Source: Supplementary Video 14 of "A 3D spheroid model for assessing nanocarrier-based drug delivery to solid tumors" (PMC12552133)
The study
The authors develop 3D co-cultures of human cancer cells and stromal cells in low-attachment 96-well plates, as models for testing drugs and nanocarriers. Most of the work is on pancreatic cancer; here the protocol is tried on lung cancer.

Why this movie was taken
It follows one well of A549 lung adenocarcinoma cells mixed with WI-38 lung fibroblasts, in medium supplemented with 2.5% Matrigel (an extracellular matrix preparation). A companion movie shows the same mixture without Matrigel. Cells were seeded in an ultra-low-attachment round-bottom well, centrifuged, and imaged in an Incucyte live-cell system. The view is a single greyscale panel with no fluorescent markers, so the two cell types are not distinguished by colour. No drug or nanocarrier treatment is mentioned. The printed clock runs from 0d 0h 0m to 7d 0h 0m; the frame interval is not stated. Scale bar 1.00 mm; the printed field size is 4.34 x 3.25 mm.

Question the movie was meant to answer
How do the size, shape and compactness of the co-culture change, if at all, over seven days with Matrigel?

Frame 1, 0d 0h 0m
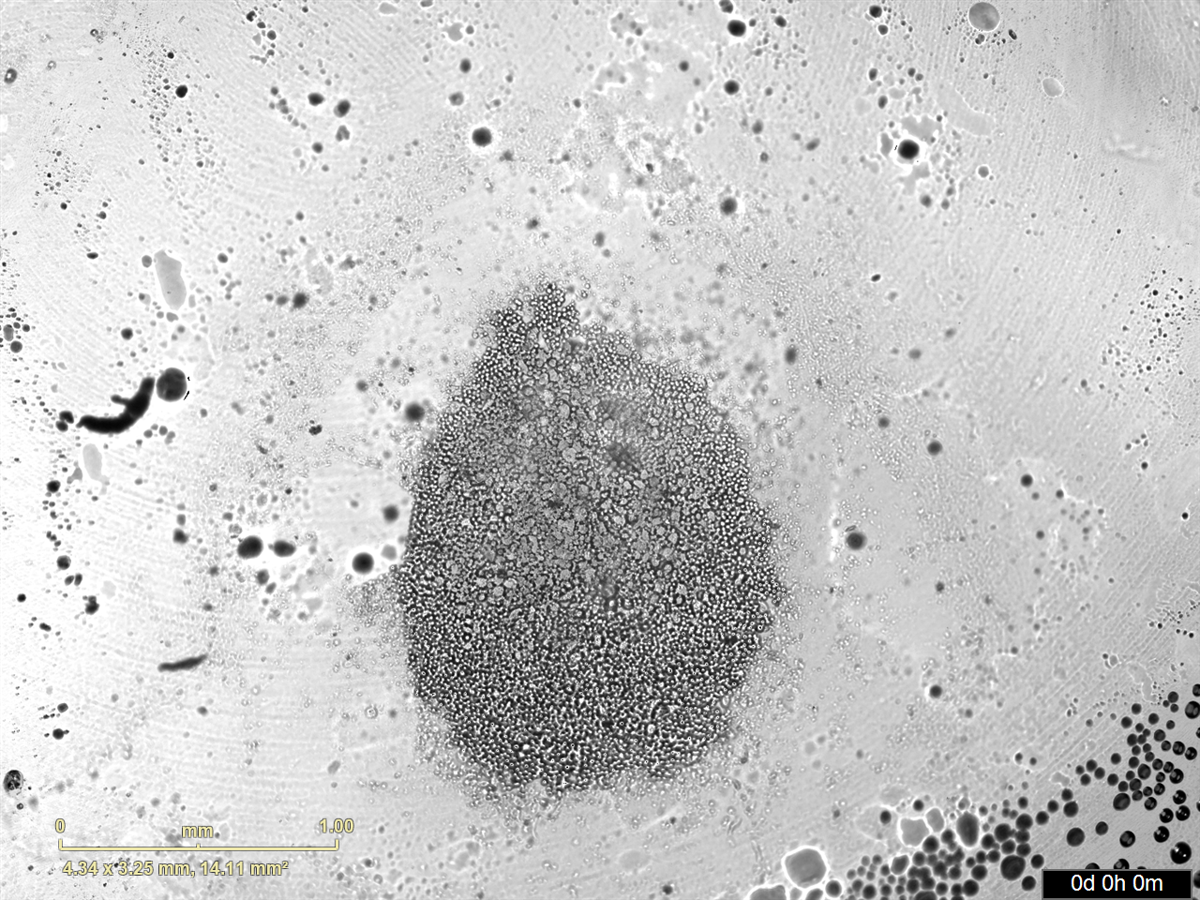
Two cell types share this well: A549 carcinoma cells, which are epithelial and can bind each other through E-cadherin, and WI-38 fibroblasts, which are contractile and make matrix. Because the ultra-low-attachment surface denies integrins a foothold, the cells can only hold on to each other or to the dilute Matrigel, whose laminin and collagen IV offer integrin ligands. In other spheroid cultures, loose cells first touch and link up through matrix and cadherins, then actomyosin tension pulls the mass tight; fibroblasts often supply much of that pull. The movie asks whether this mixture, given Matrigel, rounds up and compacts, and whether it later grows.

At time zero the cells are still a sediment rather than a tissue. Centrifugation has gathered them into a pear-shaped patch about 1.4 by 1.9 mm, and individual rounded cells remain resolvable almost everywhere, so they have not yet flattened against one another or merged their borders. The ragged margin, with stray cells and small particles around it, suggests little tension along the edge, and the outline probably reflects how the cells settled. Larger and smaller round profiles are mixed together, but without labels neither can be assigned to a cell type. The dark spheres scattered outside are probably bubbles or droplets, not cells.

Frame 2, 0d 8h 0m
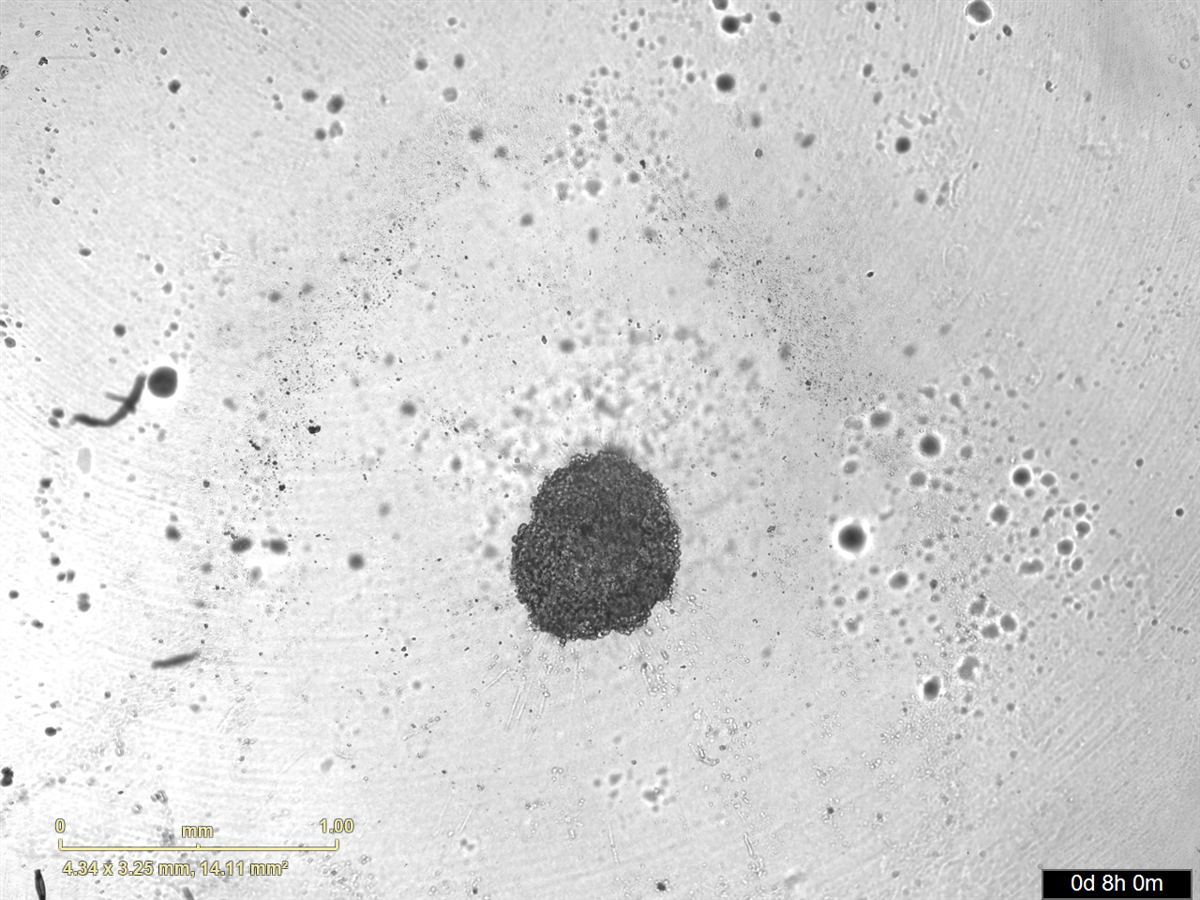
The cells have pulled themselves from a loose sediment into one cohesive aggregate within eight hours. The mass now measures about 0.6 by 0.7 mm, with roughly one-sixth of its starting projected area, and its margin has moved inward on all sides around nearly the same centre. Relatively few cells remain outside, so gathering explains this better than cell loss. The much darker body suggests that cells have piled into a thicker, denser mass.

Actomyosin contraction, transmitted through cadherins and integrin-bound Matrigel, probably drives this. In the companion well without Matrigel, the same mixture at 8 h is still spread out as a broken network of clumps, so fibroblast pull alone probably does not gather it this fast; matrix that links the cells may let that pull act across the whole sheet. Straight strands, some with rounded cells or particles nearby, radiate mainly from the lower margin, with finer ones at the upper edge. They may be matrix drawn taut by the contracting mass, though cell protrusions or trails left by retreating cells could look similar. Rounded cells still stud the lobed edge, so surface cells have not yet merged into a smooth boundary and rounding is incomplete.

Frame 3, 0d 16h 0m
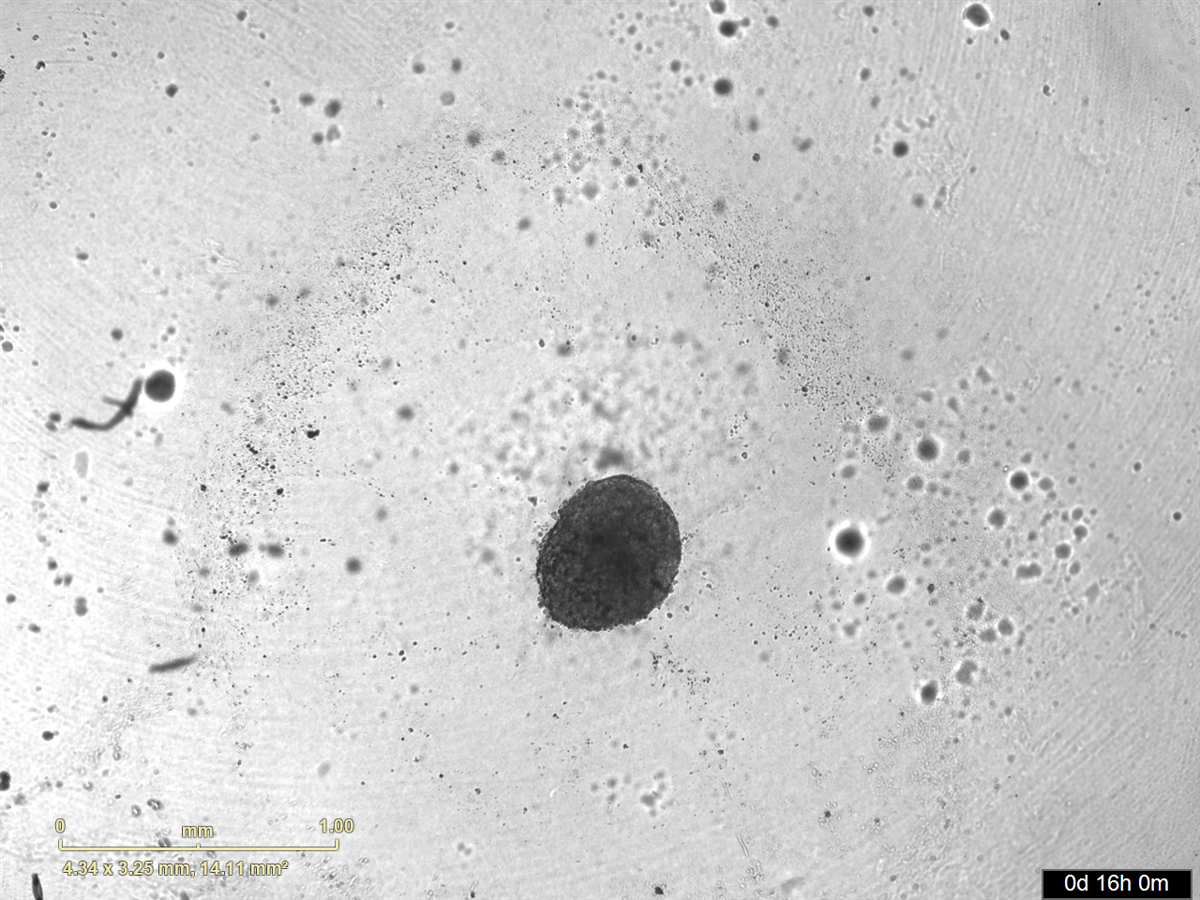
The aggregate is moving from gathering cells to consolidating them into a spheroid. It shrinks to about 0.52 by 0.56 mm, losing roughly 30% of its projected area, far less than in the first eight hours. Most of the fast pulling-in is therefore over.

The lobes and the notch have been smoothed into an oval, and individual cells are harder to resolve within the darker body. Neighbours have probably flattened against one another as cadherin contacts spread and cortical actomyosin tightened the surface, as in other maturing spheroids, although some rounded cells still dot the edge. Matrix secretion could contribute but cannot be seen here.

The upper and left margins retreat most while the right barely moves, so the mass either contracts unevenly or shifts slightly. Most of the radiating strands are gone and only a faint, beaded one still reaches outward beside the right margin. The others may have detached or been drawn in, but nearby particles look different too, so a focus change could hide some. The small dark particles left outside may be unincorporated cells or debris.

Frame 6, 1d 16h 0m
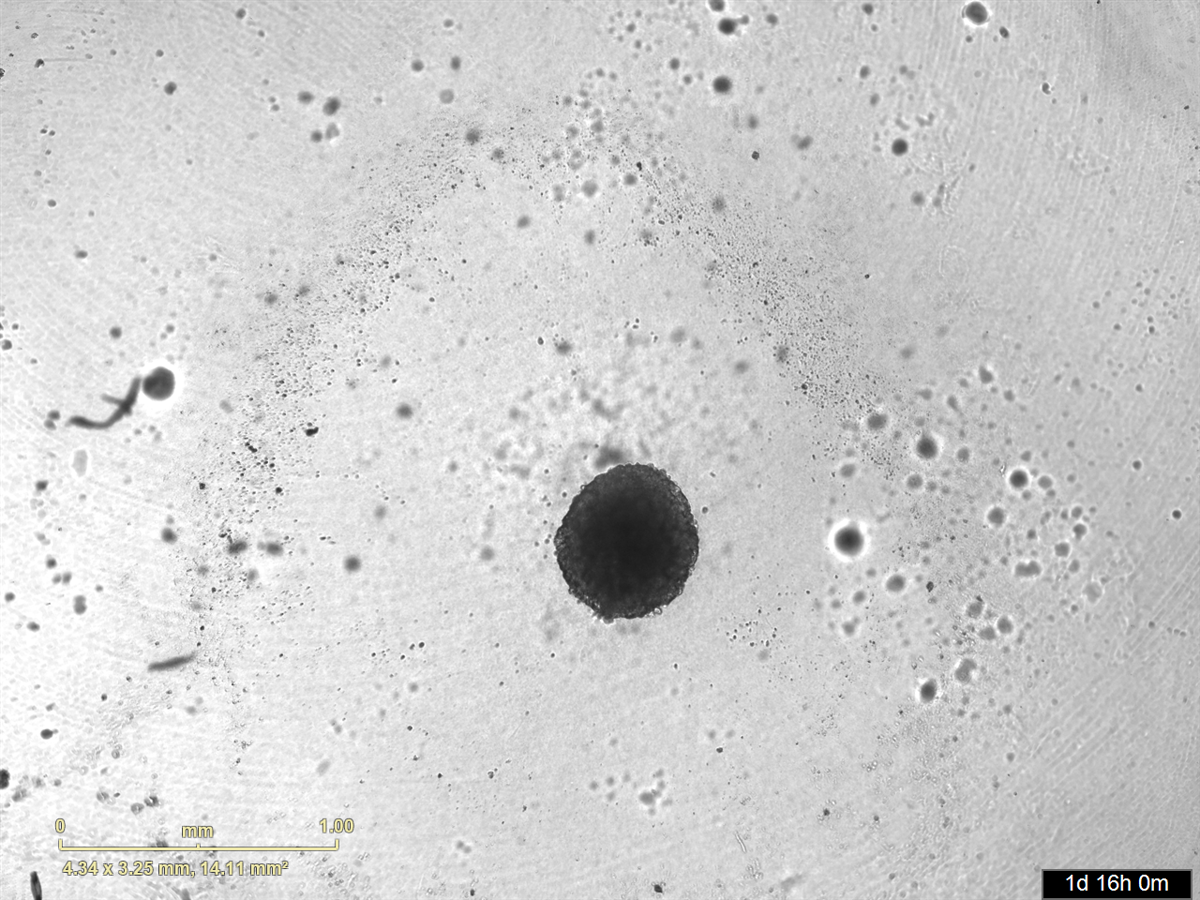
The aggregate has stopped shrinking and is now reorganising into a rounder, denser spheroid. Its dimensions hold near 0.52 by 0.56 mm over 24 hours while the tilted oval becomes less elongated, its long-to-short axis ratio falling from about 1.2 to 1.1, so cells probably rearrange under tissue surface tension; some of the rounding could come from the body turning. The interior darkens progressively into a nearly opaque core with a paler rim. At constant projected area, this suggests greater thickness or tighter packing; mammary cell aggregates are likewise disc-like at 24 h and become spherical by 48 h (PMC6361217). Darkness alone does not show necrosis. Growth, if any, is balanced by further compaction or cell loss.

Rounded cells now bulge more distinctly from the rim, so the outermost cells are less flattened than those within. They may be weakly adherent, dividing or dying.

The spheroid wanders, ending about 0.08 mm away, so it is not firmly anchored. Faint strands still run out below it at 24 and 32 h, and none is evident at 40 h; matrix tethers may have been released, or lie out of focus.

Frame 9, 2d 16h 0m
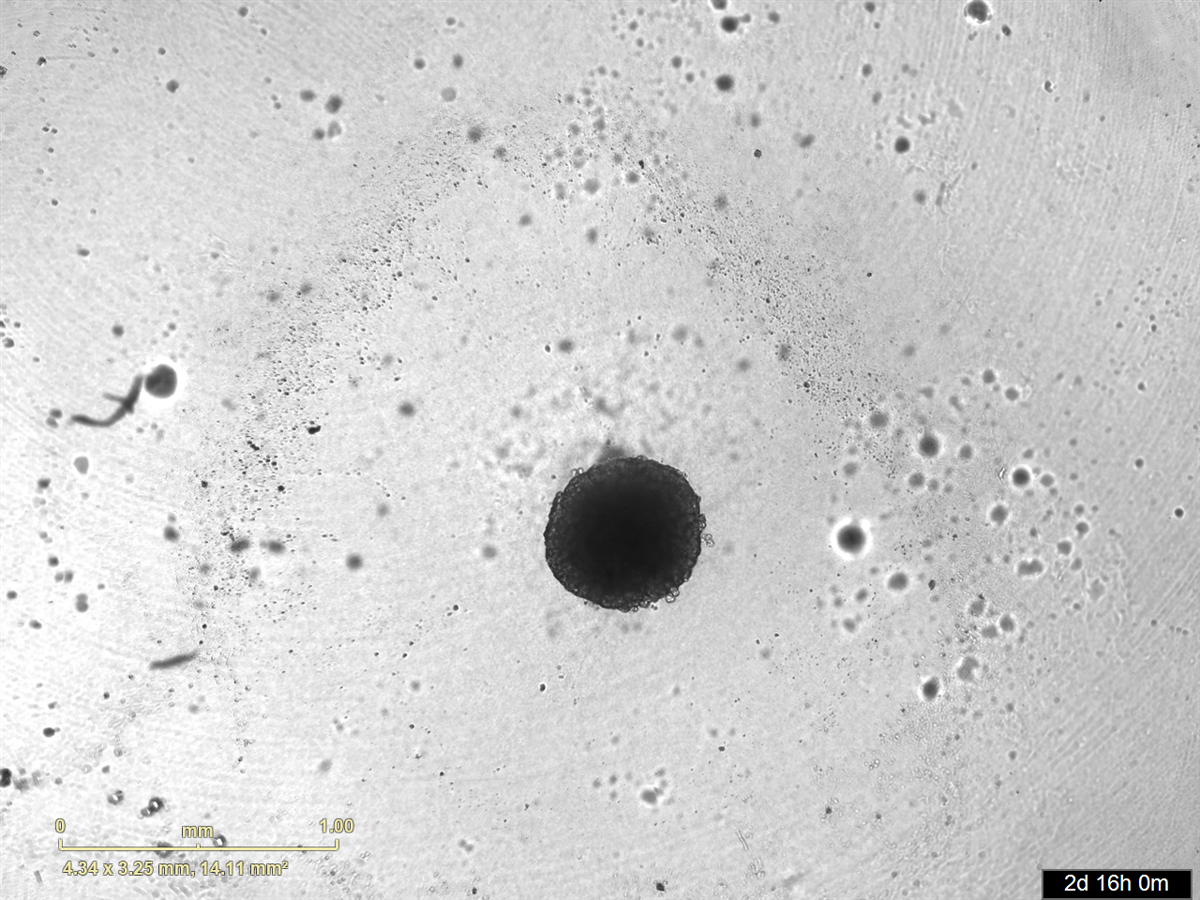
The spheroid has probably passed from compaction into slow net expansion. It widens gradually from about 0.52 to 0.57 mm while its other axis lengthens little, to about 0.57 mm, raising projected area by roughly 15% and making it nearly circular. The gain is smallest in the first eight hours. The core stays at least as dark, which fits added cells or matrix better than simple loosening. A549 division is the likeliest source, since these cells double in about a day in flat culture, and a gain this small suggests that crowding or cell loss restrains them. Turning of an uneven body or slight flattening could also widen the outline.

The rim remains paler because it is thinner in projection, so it cannot be read as a proliferating zone. Small groups of rounded cells now project from it, most clearly on the right and lower sides. They may be weakly adherent, dividing or being extruded. At 2d 0h a few thin, straight strands show again below the spheroid, separated from its edge and carrying no visible cells, and by 2d 8h they are not seen. They look more like leftover matrix or cell trails passing through focus than invasion, so the mass remains cohesive.

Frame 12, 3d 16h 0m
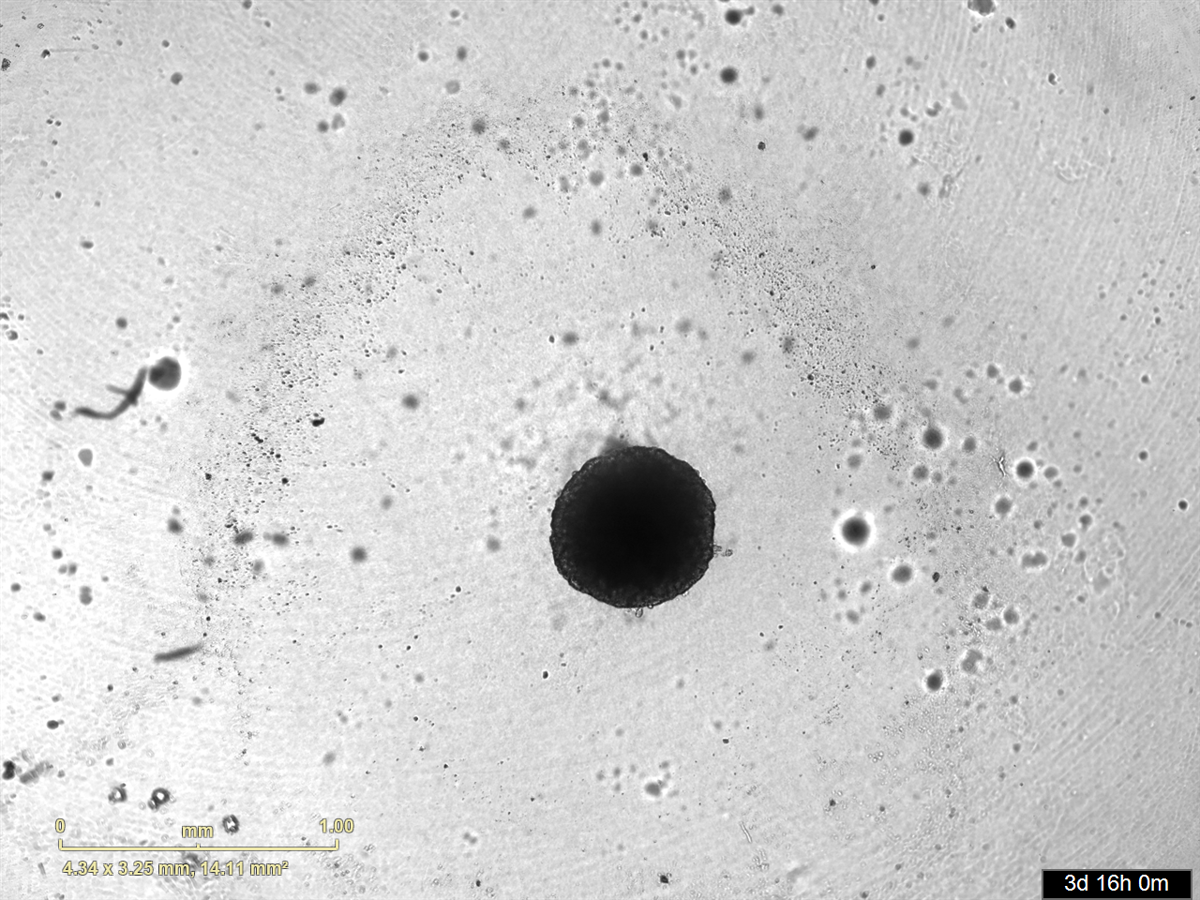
The spheroid is now growing evenly and its surface is knitting into a smoother layer. Both axes have lengthened, to about 0.60 mm each, adding about 12% to the projected area while the core stays opaque. Growth along both axes weakens the earlier idea that turning or flattening explained the expansion, and favours cell division, with secreted matrix possibly adding bulk. If the body is roughly spherical, its volume rose by only about 15–20% in a day, so most cells are probably dividing slowly or being offset by losses.

Many of the rounded cells that studded the rim no longer project, and the margin is tighter. They have probably flattened into the surface as neighbours spread their contacts, though some could have been shed.

On the right side, a few rounded cells stay attached as a short chain, less than 0.1 mm long, and another tuft hangs from the lower edge. The cells look rounded rather than elongated, which suggests loosely tethered or extruded cells more than invasion, but the chain does project farther than before.

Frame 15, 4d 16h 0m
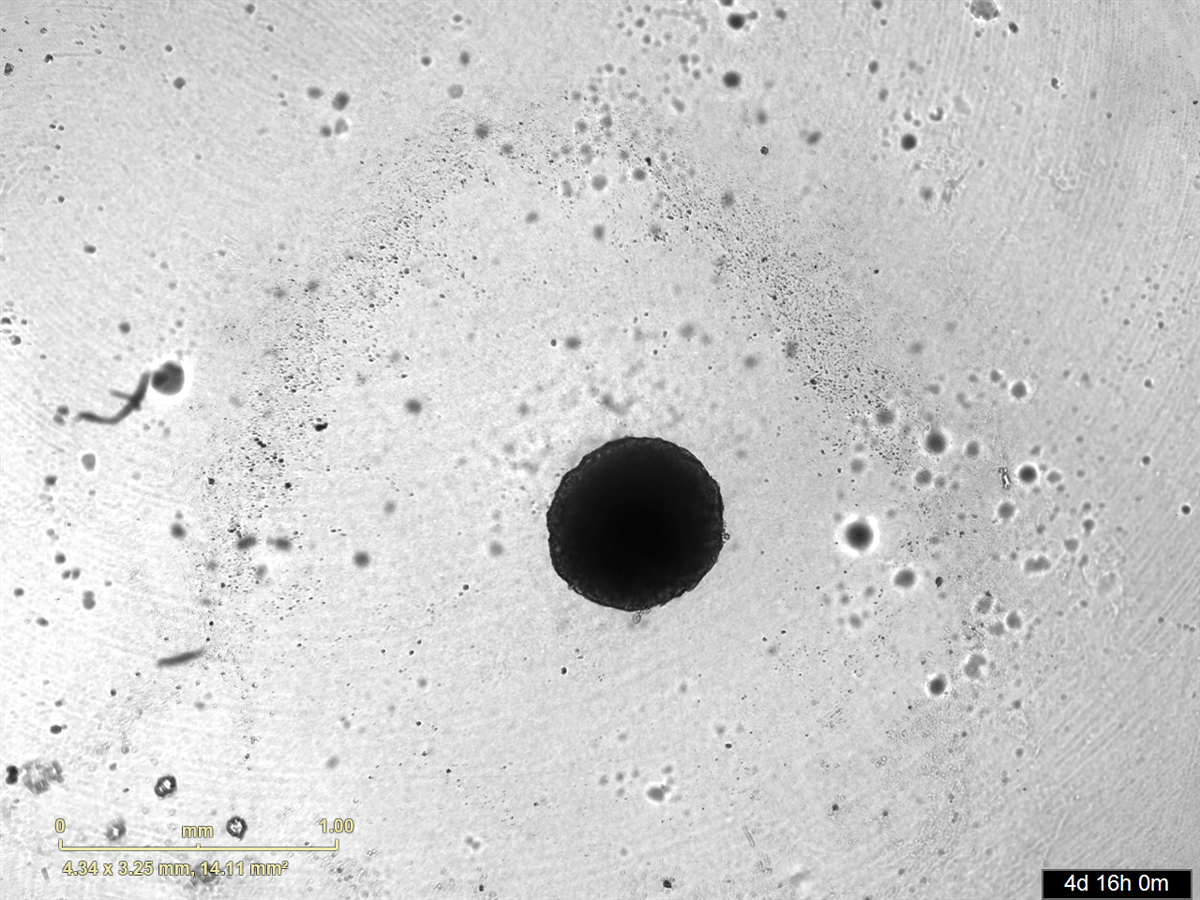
The spheroid keeps growing at a steady pace, while its surface cells become better integrated. It reaches about 0.64 by 0.63 mm, with roughly 13% more projected area gained through the day. If it is near-spherical, its volume would double in about four days, much slower than A549 cells in flat culture. A subset of cells is probably dividing while others rest or die. In other tissues and spheroids, oxygen typically runs short beyond roughly 0.1–0.2 mm (PMC3899881), so central cells may be arrested; the opaque core cannot show that.

The rim is smoother, and its cells probably share more continuous, tensed contacts. The right-hand chain shortens to a small nub as the margin advances toward it, so its cells were probably drawn in or partly shed, which weakens any reading of it as early invasion. The lower tuft persists. The upper margin advances most while the lower barely moves, suggesting a small drift superimposed on growth.

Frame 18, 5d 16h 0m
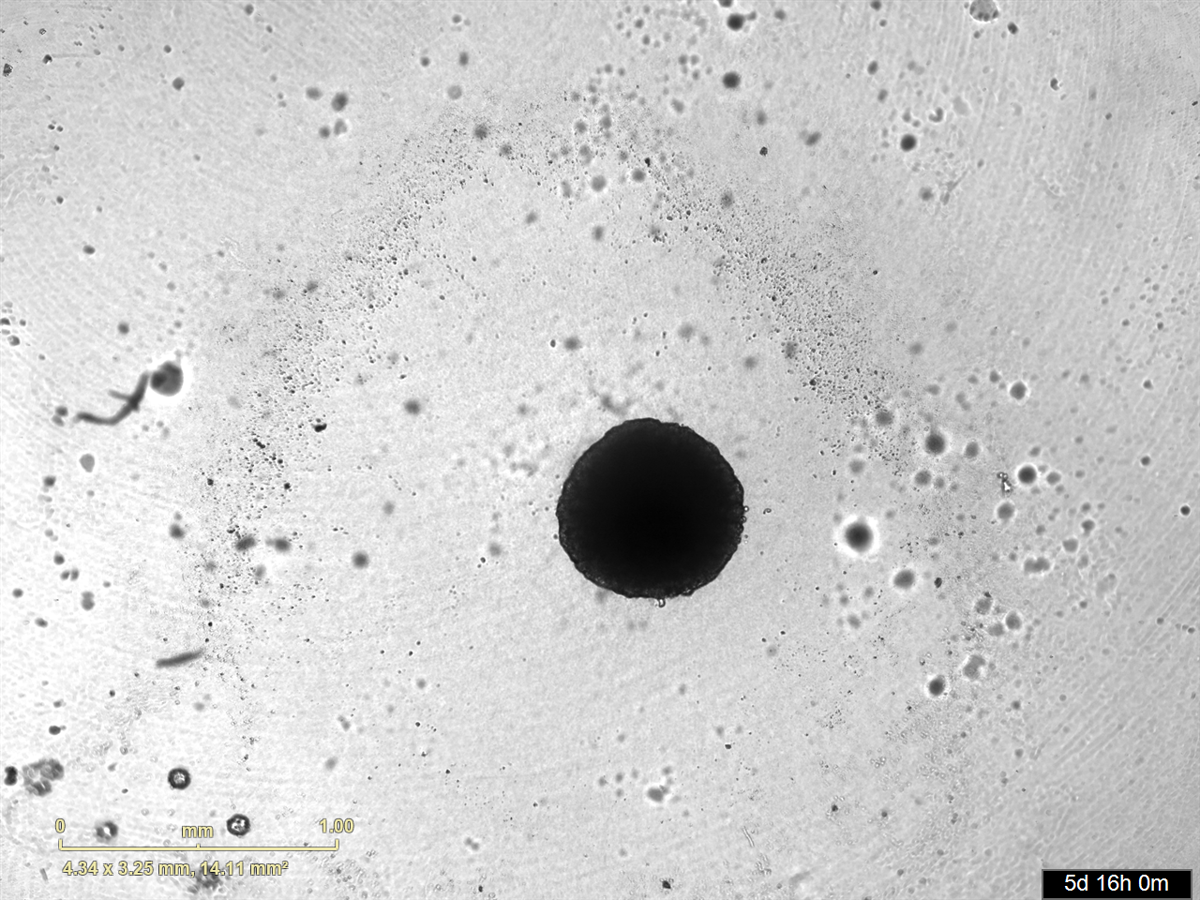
The spheroid keeps growing as one cohesive body, though perhaps a little more slowly. It reaches about 0.68 by 0.66 mm, adding roughly 9% to its projected area in small steps through the day, against about 13% the day before. Slowing would fit a growing spheroid in which a smaller share of cells has good access to oxygen and nutrients, but one day's difference is too small to show a trend. Division probably still outpaces loss.

The surface remains tight, with no invasive strands, so cell adhesion and tension still hold the expanding mass together. The lower tuft condenses to a small, rounded remnant. A fragment now lies free beside the small cells on the right margin, which suggests shedding of weakly attached or dying cells, although loose debris could have drifted there.

The whole body shifts about 0.08 mm up and to the right, mostly in the second half of the day, while surrounding particles stay put. It therefore remains unanchored, and slight rolling or fluid motion explains this better than directed migration.

